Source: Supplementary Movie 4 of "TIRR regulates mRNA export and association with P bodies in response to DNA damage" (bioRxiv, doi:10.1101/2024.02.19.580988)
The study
The authors ask what TIRR, known as a regulator of the DNA repair protein 53BP1, does with RNA in human cells after DNA damage, including where TIRR is found in the cell and how it relates to P bodies (cytoplasmic membrane-less compartments containing RNA and RNA-binding proteins).

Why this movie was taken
It follows TIRR together with a P-body marker in live U2OS cells transfected with both constructs. Green is TIRR tagged with photoactivatable GFP, which becomes about 100 times brighter once activated with violet light (405 or 413 nm; the paper gives both). Red is LSM14A-mScarlet, the P-body marker; overlap appears yellow to orange. Single merged panel, spinning disc confocal. The methods give one image every 4 s for 2 min; no clock is printed. Scale bar 10 µm. The methods describe irradiation to induce damage just before imaging, but whether this particular cell was irradiated is not stated, nor is the exact frame of activation.

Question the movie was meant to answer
How is TIRR distributed relative to the LSM14A marker in a living cell over time?

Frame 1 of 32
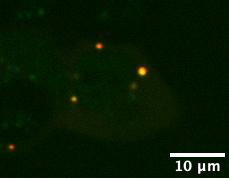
The system is a human U2OS cell whose P bodies are condensates of repressed mRNA and RNA-binding proteins that form without a membrane and exchange material with the cytosol. LSM14A helps assemble them alongside partners such as DDX6. TIRR is known from other work to bind the Tudor domain of 53BP1 and keep it off chromatin until DNA damage releases it. TIRR also binds RNA, so the movie asks whether it shares these cytoplasmic compartments.

LSM14A is already condensed into a few compact, well-separated P bodies, while a weak diffuse pool marks cytoplasm around a darker central region, probably the nucleus. TIRR signal coincides with LSM14A most strongly in the largest body, beside that region, and in a smaller one on the opposite side. Two other bodies are dominated by LSM14A. Because a dim body can carry relatively more TIRR signal than a brighter one, simple bleed-through is a less likely explanation, though one merged panel cannot exclude it.

TIRR is otherwise faint and diffuse, with weak puncta lacking obvious LSM14A that could be TIRR or autofluorescence. This low signal may mean that most of the tagged TIRR is not yet activated, so weak fluorescence here does not show that TIRR is absent.

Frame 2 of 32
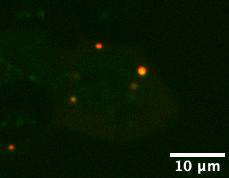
The P bodies persist as discrete condensates over these 4 s, and TIRR still overlaps LSM14A in the same ones, so the association outlasts a single exposure. None fuses, divides or dissolves. The small body on the far side of the presumed nucleus shifts by only a fraction of a micrometre, compatible with the confined jostling of P bodies in crowded cytoplasm known from other work, though this step is close to the measurement limit. It also dims in both LSM14A and TIRR, which suggests it is slipping slightly out of focus.

The largest body now shows less TIRR relative to LSM14A, but so, to a smaller degree, do the other bodies and the faint cytosol. A dip shared by separate condensates is more likely brief imaging flicker or bleaching than TIRR leaving one body for the cytosol, which does not brighten. The faint TIRR-channel puncta lacking LSM14A look slightly rearranged, so some may be mobile. There is no surge in TIRR fluorescence, hence no sign of an activation step here.

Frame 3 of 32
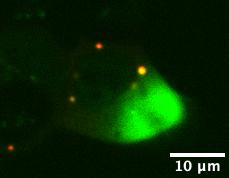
The TIRR tag has now been photoactivated in one lobe of cytoplasm, so a pool already present there lights up within one interval. The jump is far too fast and large for new synthesis or import, and it supports the earlier suspicion that most tagged TIRR was unactivated. The signal fills the lobe to the cell edge and fades toward the presumed nucleus and far cytoplasm. Such a steep gradient suggests the frame caught TIRR soon after local activation, before it had mixed. Binding to RNA or slow-moving complexes could also restrain it. The darker band across the lobe may be organelles excluding TIRR, or uneven illumination.

The largest P body, at the margin of this pool, regains the TIRR signal it lost in the previous frame, and the faint body beside it brightens with the glow around it. Neither stands further above its surroundings than before activation, so this does not yet show activated TIRR entering P bodies. The distant P bodies recover only slightly. All LSM14A condensates remain intact.

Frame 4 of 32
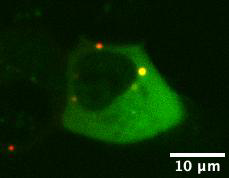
Most photoactivated TIRR behaves as a mobile cytosolic pool: within about 4 s the intense lobe dims as signal spreads around the nucleus, reaching cytoplasm more than 10 µm away. Spread of that order suggests diffusion of several µm²/s or more, which weakens tight RNA binding as the main restraint. Mixing is incomplete, as the far rim remains dimmer.

The dark band across the lobe has gone, so it was probably uneven activation rather than organelles. The nucleus, now sharply outlined, stays dark. The envelope evidently slows TIRR entry, as expected for a fusion of roughly 50 kDa, or larger if it dimerises, as TIRR does in vitro (PMC5974088).

The largest P body brightens further in TIRR and outshines adjacent cytosol. Its rim gains about as much as the cytosol beside it, while its centre is at the display limit, so activated TIRR now surrounds and may enter the body, but concentration there cannot be read. The upper body shows no clear gain, perhaps because little activated TIRR has reached it. The far-side body begins to lose LSM14A signal, probably through focus. One LSM14A body lies outside this cell's filled outline, and no activated TIRR spreads toward it, so it probably belongs to a neighbour and is no test of recruitment.

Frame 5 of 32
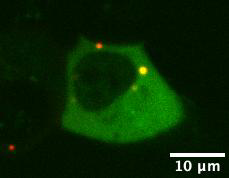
Activated TIRR keeps equilibrating through the cytosol: the formerly bright lobe dims again while the rim on the opposite side of the nucleus brightens, nearly levelling the gradient after about 8 s. A loss at the source matched by a gain far away favours redistribution over bleaching alone. The change is smaller than in the previous interval, as expected when diffusion runs down its own gradient. The nucleus stays dark, so entry is much slower than cytosolic mixing.

The largest P body shifts by about 0.2–0.3 µm but keeps strong TIRR and LSM14A signal as nearby cytosol dims, supporting TIRR held in the body over mere surrounding glow. That excess was already present before activation, so it need not be newly arrived TIRR. The upper body remains dominated by LSM14A although activated TIRR now surrounds it, and it brightens less than its surroundings. That weakens poor supply as the explanation and suggests slow uptake or few free binding sites. The far-side body loses more LSM14A signal, probably by drifting out of focus, though partial dissolution cannot be excluded.

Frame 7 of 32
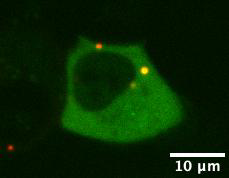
Activated TIRR has nearly finished mixing through the cytosol about 16 s after it first lit up: the original lobe dims a little more while the cytoplasm across the nucleus clearly gains, so the two now match closely. The nucleus stays dark, so little activated TIRR has crossed the envelope on this timescale.

The largest P body still holds TIRR well above the surrounding cytosol, but its balance tips back slightly toward LSM14A as that cytosol dims. Reversible partitioning, in which TIRR in the body follows the soluble pool, would do this, but so would simple overlap with that pool, bleaching or a small focus change. The upper body remains LSM14A-dominated despite continued TIRR supply, so neither body visibly accumulates the newly activated protein.

The largest body and its faint neighbour each shift by roughly 0.3–0.5 µm without fusing, consistent with confined motion. The far-side body survives only as a trace of LSM14A nearer the cell rim, still most likely out of focus. A tiny TIRR punctum without obvious LSM14A persists in the lobe; its identity is unclear.

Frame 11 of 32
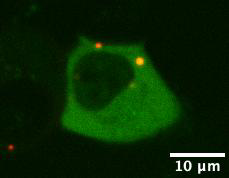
The largest P body makes a sustained run through the cytosol, covering almost 2 µm in about 16 s along the strip between the nucleus and cell edge. Successive steps keep the same general heading, fastest early on, while the faint body beside it stays almost still. Confined jostling no longer fits this body well. The adjacent cell edge shifts only about 0.1 µm, so it is not pushing the body. The movement may be motor-driven along the cytoskeleton or a local cytoplasmic flow. Its mean speed, about 0.1 µm/s, is slow for uninterrupted motor transport.

As it travels, its TIRR excess over the cytosol falls by about a third, although LSM14A holds and cytosolic TIRR dims only slightly. Activated TIRR may be leaving in exchange for unactivated TIRR. But the LSM14A body in the neighbouring cell, with no activated pool around it, has also lost TIRR-channel signal since activation while keeping LSM14A, so bleaching of signal that predates activation is at least as likely.

The nucleus stays dark. The far-side body remains a faint trace at the rim. A separate dim LSM14A body about 4 µm along the same nuclear edge has been there from the start and stays visible.

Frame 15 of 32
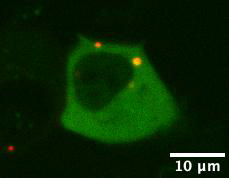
The largest P body has ended its directed run and is now jostling in place beside the nucleus. Its steps of about 0.2–0.4 µm change heading, including a reversal along its former path, and leave it only about 0.5 µm closer to the nucleus after 16 s. A brief cytoskeletal pull or local cytoplasmic flow, followed by confinement, would explain this better than continuous motor transport. The narrowing space between nucleus and cell edge may contribute.

The body still concentrates TIRR above the cytosol, but its TIRR–LSM14A balance now fluctuates without a clear trend. The upper body briefly leans toward TIRR at the same moment, so some of this variation is probably shared imaging noise.

The cytosolic pool is nearly steady, suggesting that mixing is essentially complete. With the nucleus still dark and the upper body still LSM14A-dominated, nuclear exclusion and unequal P-body signal both outlast mixing. Meanwhile the cell margin along the activated lobe draws in by roughly 0.4–0.5 µm, continuing a slow pull-back since activation. Edge retraction is common in cultured cells, so a response to violet light is only a guess.

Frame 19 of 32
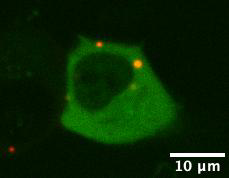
Small P-body condensates probably move through the focal plane while TIRR's overall distribution holds steady. Within the first 4 s a compact spot carrying LSM14A, with TIRR barely above the nearby cytosol, becomes distinct at the cell rim across the nucleus, and it persists. A faint LSM14A trace has lingered there since the far-side body faded, so this is most likely that body coming back into focus after drifting about 1 µm outward, which favours defocus over dissolution. The other dim LSM14A spot, about 4 µm along the nuclear edge, fades at the same time and is clearly a separate body.

The largest P body and its faint neighbour move about 0.5 µm, reversing and then advancing nearly in step, so their spacing barely changes. The upper body shifts by only about half as much. Shared local cytoplasm or cytoskeleton may carry the pair, with slight drift of the field contributing.

The largest body ends with less TIRR above the cytosol than in the previous interval, although LSM14A holds, so its slow loss of TIRR signal has resumed. Bleaching or exchange could cause it. The upper body stays LSM14A-dominated. The nucleus is still dark about 64 s after activation, with only a slight rise in signal since the pool mixed.

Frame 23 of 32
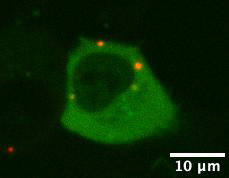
The rim condensate moves inward by about 0.8 µm, from the cell margin to beside the nucleus, while TIRR's overall distribution stays stable. Most of that travel comes within one 4 s interval, after several seconds of little net movement, and the other bodies make no matching shift, so field drift cannot explain it. A brief cytoskeletal pull or local cytoplasmic flow would fit. As the spot becomes clearer, probably through better focus, its TIRR now stands plainly above the adjacent cytosol, so this body does hold TIRR.

The largest P body steps about 0.4 µm toward its faint neighbour in the same interval, and the neighbour follows by less than half as much. That weakens my earlier idea that shared cytoplasm carries the two together. They remain separate.

The largest body's TIRR excess over cytosol drops by about 40% early in this interval and stays low. Its LSM14A signal also dips by the end, so defocus contributes, but bleaching or loss of TIRR would fit the longer decline. The upper body stays LSM14A-dominated while the smaller bodies keep relatively more TIRR, so size or LSM14A content alone does not predict TIRR content. The nucleus remains dark about 80 s after activation.

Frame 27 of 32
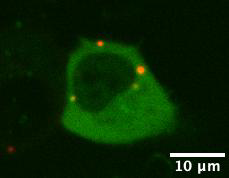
The largest P body travels again, moving about 0.9 µm along the narrow strip of cytosol, mostly within the first 8 s before slowing. Its faint neighbour barely moves, so their separation shrinks from about 3.9 to 3.1 µm without contact. That confirms independent movement and fits intermittent pulling or local cytoplasmic flow better than shared transport.

The P body across the nucleus gains LSM14A signal for roughly 8 s and then loses it, shifting by up to 0.5 µm and partly back. A pass through the focal plane is likelier than assembly and loss of LSM14A that fast. As the body sharpens, its balance leans toward LSM14A, probably because surrounding soluble TIRR contributes less to its signal. Even at its sharpest, though, its TIRR exceeds the adjacent cytosol by more than in the largest body at the same time. This supports real TIRR content in a small condensate and strengthens the idea that P bodies differ in how much TIRR they hold.

The largest body retains a modest TIRR excess, and the upper body stays LSM14A-dominated. Cytosolic TIRR is steady and the nucleus still dark about 96 s after activation.

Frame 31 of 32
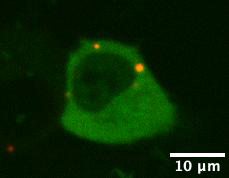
The P bodies keep moving independently, in short bursts, while TIRR's overall distribution holds. The body across the nucleus returns about 0.7 µm toward the cell margin within the first 4 s, roughly undoing its earlier inward step, then creeps about 0.4 µm farther along the rim. The upper body stays nearly still until the last interval, when it steps about 0.7 µm toward the nucleus. Because these jumps differ in time and direction, brief cytoskeletal pulls or local flows fit better than whole-cell or field drift.

The margin body and the largest body's faint neighbour fade, and the upper body loses LSM14A signal as it steps. Movement out of focus is likelier than dissolution, and uniform bleaching would not spare the largest body. The upper body's lean toward TIRR is therefore weak evidence for uptake.

The largest body's TIRR excess more than doubles within 8 s, then partly relaxes. Its LSM14A signal also broadens and brightens while cytosolic TIRR does not, so the body has probably come into better focus rather than taken up TIRR. It follows that part of its earlier decline was focus too. The nucleus remains dark about 112 s after activation.

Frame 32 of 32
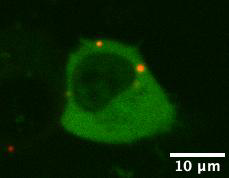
The P bodies are still moving independently as the movie ends. The upper body reverses its last inward step, moving about 0.65 µm back toward the cell margin and along it within 4 s, while the other bodies move no more than 0.2–0.3 µm. A field shift cannot explain this, and such a quick reversal fits a transient tug or local flow better than sustained transport.

The largest body swings back toward LSM14A, ending its brief lean toward TIRR, while surrounding cytosolic TIRR is steady. Its LSM14A signal falls as well, so a focus change is likelier than TIRR release. A small TIRR excess over the cytosol remains. The upper body now carries a clear TIRR contribution beside LSM14A, so my description of it as persistently LSM14A-dominated was too firm.

About 116 s after activation, TIRR remains a well-mixed cytosolic pool overlapping LSM14A in P bodies. The nucleus is still dark beside the cytosol, although its signal has crept up since mixing ended; slow entry or more out-of-focus cytosol could explain that. Without known irradiation or an undamaged control, this cannot show a damage response.

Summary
Before activation, LSM14A marks a few P bodies, several also carrying TIRR-channel signal. Photoactivation, between 4 and 8 s, lights TIRR already present in one cytoplasmic lobe. Activated TIRR spreads around the nucleus by 12 s and nearly levels by about 24 s, so much of it is mobile and soluble. The nucleus stays dark beside the cytosol to the end (124 s); its signal creeps from about 10 to 17% of the cytosolic gain after mixing, so entry is slow at most.

The largest P body is brightest in TIRR around 12–20 s, when activated TIRR surrounds it, but it brightens about as much as the cytosol beside it. Its excess over the cytosol is highest before activation, falls to about a fifth by 76–104 s, recovers briefly near 112 s as LSM14A also brightens, and is small but still present at the end. Bleaching, exchange with unactivated TIRR and focus could all contribute.

P bodies persist without visible fusion or division. They move independently: the largest travels almost 2 µm during 24–40 s, then alternates pauses and short steps. The far-side body fades, lingers as a trace at the rim, and returns, so its fading is probably defocus.

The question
The movie answers partly. Most visible TIRR forms a diffuse cytosolic pool, and a minority overlaps LSM14A condensates. Frame 1 shows overlap before the pool lights up. After mixing, the far-side body in frames 24–26 is the clearest case: in focus, its TIRR exceeds adjacent cytosol by more than the largest body's does. The faint neighbour of the largest body also usually stands above the pool. No body shows more TIRR above its surroundings than before activation, so recruitment of newly activated TIRR is not demonstrated. The upper body is mostly LSM14A-dominated, so association appears unequal.

One merged optical section cannot exclude bleed-through or measure partitioning. TIRR signal falls in the largest body while LSM14A largely holds, so constant bleed-through cannot explain all of it. Unknown irradiation and no undamaged control mean that the movie cannot show damage-induced relocalisation or RNA dependence.

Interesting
1. Before activation the largest body is roughly twenty times brighter than the cytosol in the TIRR channel, yet after activation it gains only about as much as the cytosol. If TIRR partitioned that strongly and exchanged freely, the body should have brightened far more. Its TIRR may exchange slowly, or the early signal may be partly autofluorescence or bleed-through. A body in the neighbouring cell, with no activated pool, also loses TIRR-channel signal, favouring bleaching. Confidence is moderate for the mismatch, low for its cause. FRAP and photoactivation inside one body, with single-label controls, would distinguish them.

2. P bodies alternate pauses with independent steps, suggesting intermittent cytoskeletal pulling or local flow. Confidence is high for movement, low for mechanism. Faster volumetric tracking with microtubule or actin labels, then acute nocodazole or latrunculin, would test this.

3. The cell edge along the activated lobe draws in by about 1.5–2 µm between frames 4 and 32, while the upper edge bows outward by about 0.7 µm. This could be ordinary protrusion turnover or a response to violet light; fading and focus could exaggerate it. Confidence is moderate for the movement, low for the cause. A membrane marker and mock-activated cells at varied light doses would help.

